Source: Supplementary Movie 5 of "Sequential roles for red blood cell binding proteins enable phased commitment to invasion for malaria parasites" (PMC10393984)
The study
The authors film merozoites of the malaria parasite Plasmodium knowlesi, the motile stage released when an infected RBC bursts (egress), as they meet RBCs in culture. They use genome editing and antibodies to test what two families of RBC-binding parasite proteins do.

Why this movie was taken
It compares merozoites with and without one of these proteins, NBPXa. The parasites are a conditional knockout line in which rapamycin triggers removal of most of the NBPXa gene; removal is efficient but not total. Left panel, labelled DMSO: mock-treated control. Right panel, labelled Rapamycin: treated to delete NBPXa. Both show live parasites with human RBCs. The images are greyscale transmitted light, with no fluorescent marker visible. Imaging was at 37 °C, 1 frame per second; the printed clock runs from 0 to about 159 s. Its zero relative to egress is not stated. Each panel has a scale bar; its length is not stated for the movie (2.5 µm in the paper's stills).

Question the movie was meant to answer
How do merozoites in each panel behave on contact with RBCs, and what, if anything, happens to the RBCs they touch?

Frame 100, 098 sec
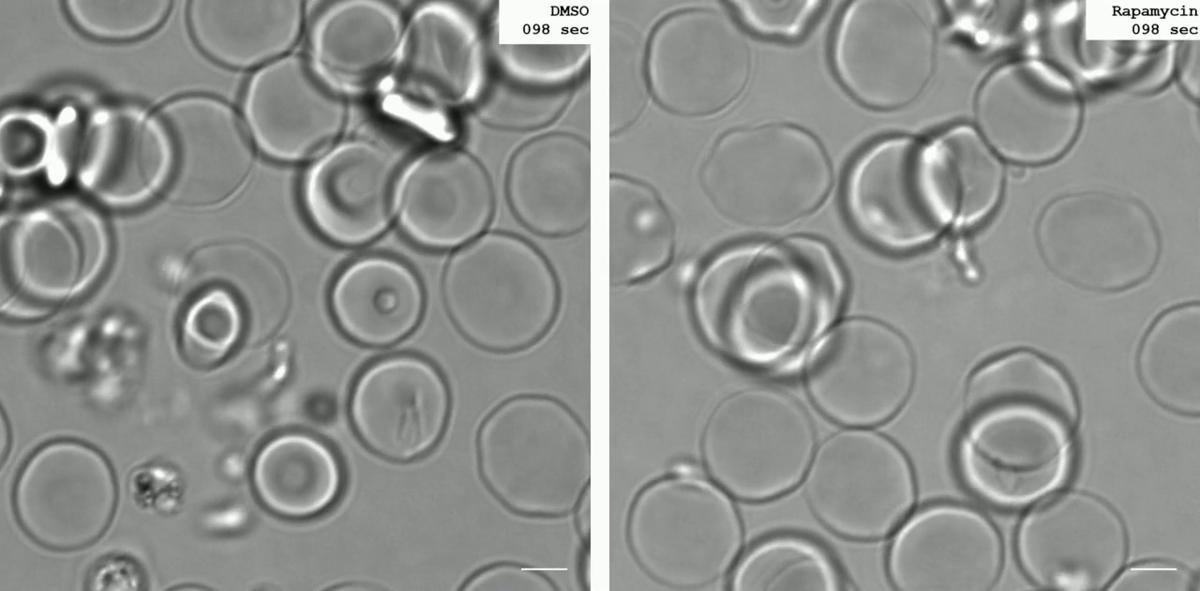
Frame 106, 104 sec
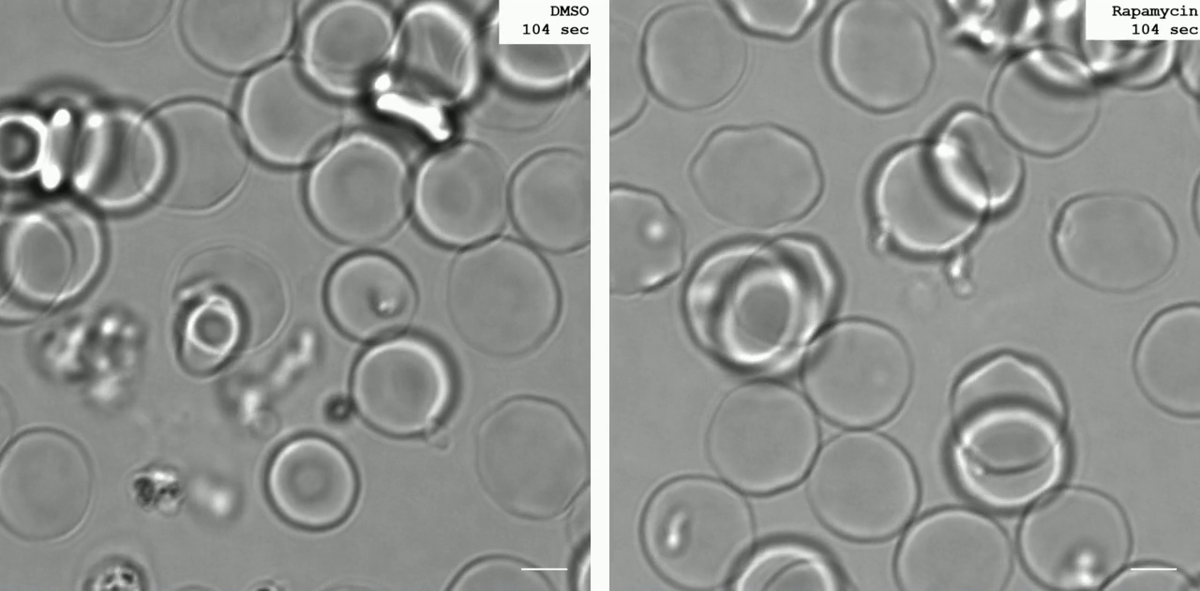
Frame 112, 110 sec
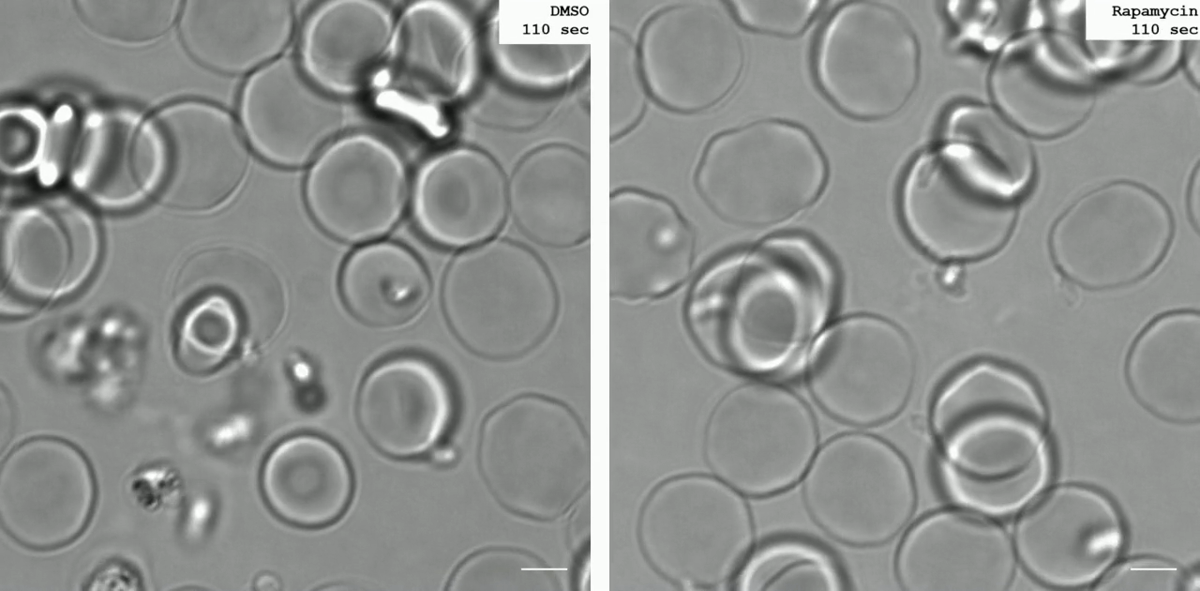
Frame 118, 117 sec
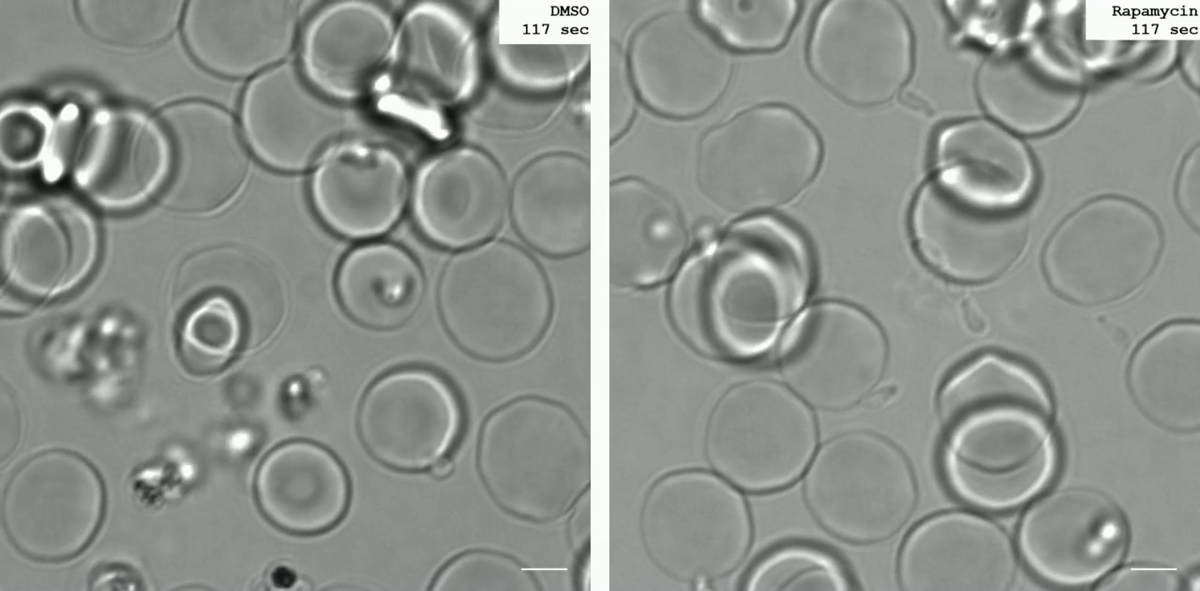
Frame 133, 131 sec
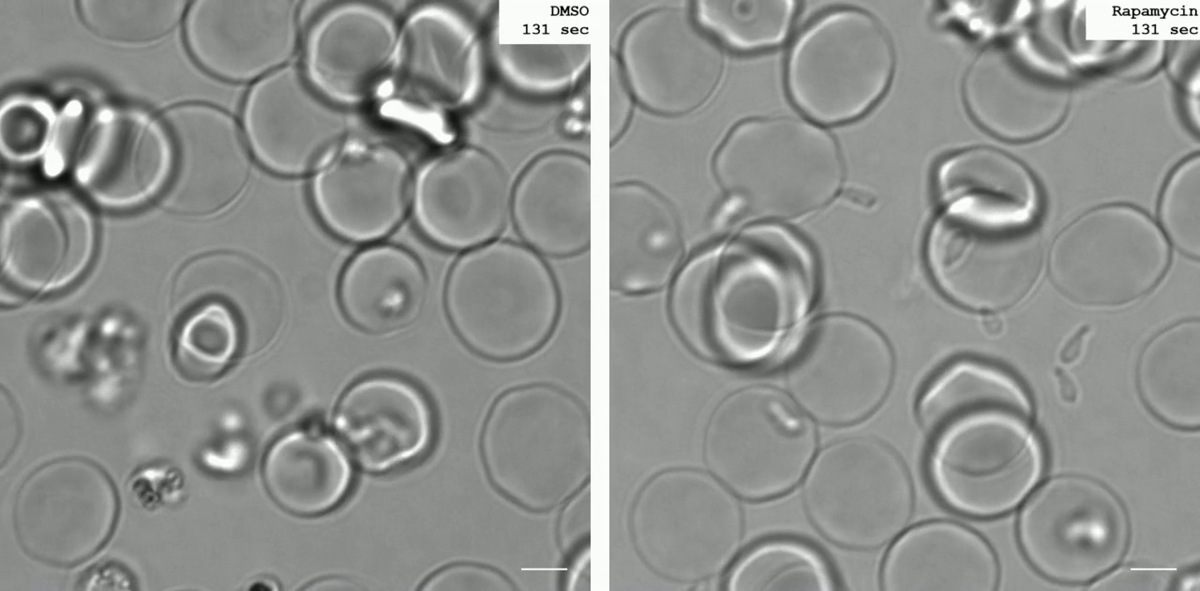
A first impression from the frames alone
A stationary pause at the rim, then quiet entry, separate from the earlier strong folding. Seen: both hosts are first wrapped or creased by a gliding parasite and then recover. A bump stays on the upper rim and a knob on the lower rim for roughly 10-20 s. A spot then appears just inside the rim (113 s upper, 121-126 s lower) while the disc remains smooth. Established: invasion is usually described as deformation, apical attachment, junction formation and entry. Inference: the long low-force pause between folding and entry suggests that the motor is disengaged or redirected while the junction is built, so strong wrapping may select or prime the site rather than drive entry. Both pauses are at the cell edge, which may be a preferred site or simply where side-on entry is visible.

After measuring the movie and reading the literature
The "pause" is mostly the parasite slowly entering
After folding a red cell, the malaria parasite seems to sit still at its edge for 10-20 seconds, but on the one cell in this movie where it can be measured it sinks in steadily for most of that time, a step the paper already shows and times.

What cannot be tested comes first: no movie opened reports motor force or the junction, so the claim that the motor is disengaged while a junction is built has no test here. What can be tested is whether the parasite is stationary for 10-20 s. On the one of two named cells where this can be measured, it is not.

On the lower DMSO cell one parasite creases the cell (frames 96-101), the disc recovers (103-104), and the parasite stands out from the rim at frame 105. From frame 109 to 124 the knob shortens from 25.8 to 9.8 pixels, almost one pixel per frame (rho -0.99), and is nearly gone by 126. By eye a body appears inside the rim from about frame 117-118. The knob keeps its place on the rim, which is why it looks parked in sparse stills, but it is sinking. Frames 105-108 show no progress and are poorly focused; a first automatic measure failed.

The upper cell is weaker. The parasite is at the rim at frame 99 beside a dark object and its depth cannot be measured. The spot at frame 114 is followed at once by denting and later crenation, which by inference fits the end of entry. A third, middle cell shows an end-on parasite on the disc, so the rim is not required.

Three of four other movies opened show the same sequence, one event each. In movie 3 the outside knob fades steadily and the faint apical dye moves inward, though the dye is weak during this phase. In movie 1 the body barely moves for about 5 s, then moves in. This goes partly against steady entry from the first second and leaves room for a short hold of 4-5 s. Movie 2 was judged by eye; movie 6 and the Rapamycin panel were not scored.

The source paper reports the separation of folding from entry. It describes a median 4 s pause with the parasite lying flat as deformation subsides, then re-orientation (3 s) and internalisation (18 s), calls deformation and re-orientation distinct, sequential steps, and prints this lower cell in Fig. 3a. A resting phase was described earlier in other species, and light-sheet imaging in P. falciparum found linear entry whose rate did not correlate with prior deformation.

Seen: folding, recovery, slow entry. Untested: motor, junction, priming. The finding is ordinary, with a wrongly read pause.

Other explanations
1. A 10-20 s low-force hold with the motor disengaged (first reader): about 3% for the lower cell. For: fixed place on the rim, smooth disc. Against: monotonic shortening f109-124. The paper places commitment, potentially including junction formation, before re-orientation, so before the knob. AMA1/RON2 and motor tests cannot be run on these movies.
2. A short hold or slow start of about 4-5 s after re-orientation, then entry: about 40%, compatible with the best explanation. For: f105-108 flat here; movie 1 nearly flat for about 5 s. Against: f105-108 are out of focus; movie 1's bright peak also dims and is a poor measure of depth; movie 3 shows no clear hold. It may be the end of re-orientation (paper median 3 s, IQR 2-4).
3. Tilt or focus drift makes the knob look shorter: about 4% as the whole cause. Against: the outline stays clear to f124 and a ring appears inside at the same site.
4. The knob is a different parasite: about 2%. Against: continuous f101-105, no other parasite seen arriving.
5. The upper spot is surface-lying or a host-response pit, not the parasite body: about 40%; 2D transmitted light cannot decide.

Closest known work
Nearest: PMC10393984 (source, opened): same event, order and timing; its named pause comes before re-orientation with the parasite lying flat, not with the knob on the rim.
PMC3515438 (opened, passages): P. yoelii and P. falciparum; deformation, then a "resting phase" of about 10 s with apical re-orientation, then invasion of about 30 s. Same order, other species.
PMC4344246 (opened, passages): P. falciparum; pre-invasion comprises contact, deformation and resting; internalisation 10-11 s. AMA1-RON2 block leaves deformation intact; cytochalasin D blocks deformation and entry but not re-orientation. Pause length under block not seen in the passages read.
PMC8206130 (opened, passages): P. falciparum light-sheet; linear internalisation whose rate did not correlate with strength or duration of prior deformation.
PMC6033891 (opened, no relevant passage returned).
Left as new: nothing established.

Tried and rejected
Automatic tip threshold on the lower cell (rho -0.26): lost faint frames; replaced by an outline minimum along a knob angle set by eye, with a control angle. Movie 3 green centroid at high threshold: no signal through most of the knob-shrinking phase, so it did not by itself show the apex moving in; repeated at low threshold with four-frame averaging. Movie 1 bright-peak track: plateau for about 5 s and tracker jump from f207. Movie 2 polar view: the first circle fit (f15) failed and the shrinkage is by eye only. Edge preference: not supported, because the middle cell and one cell in movie 2 show end-on parasites on the disc. Micrometre scale not used.

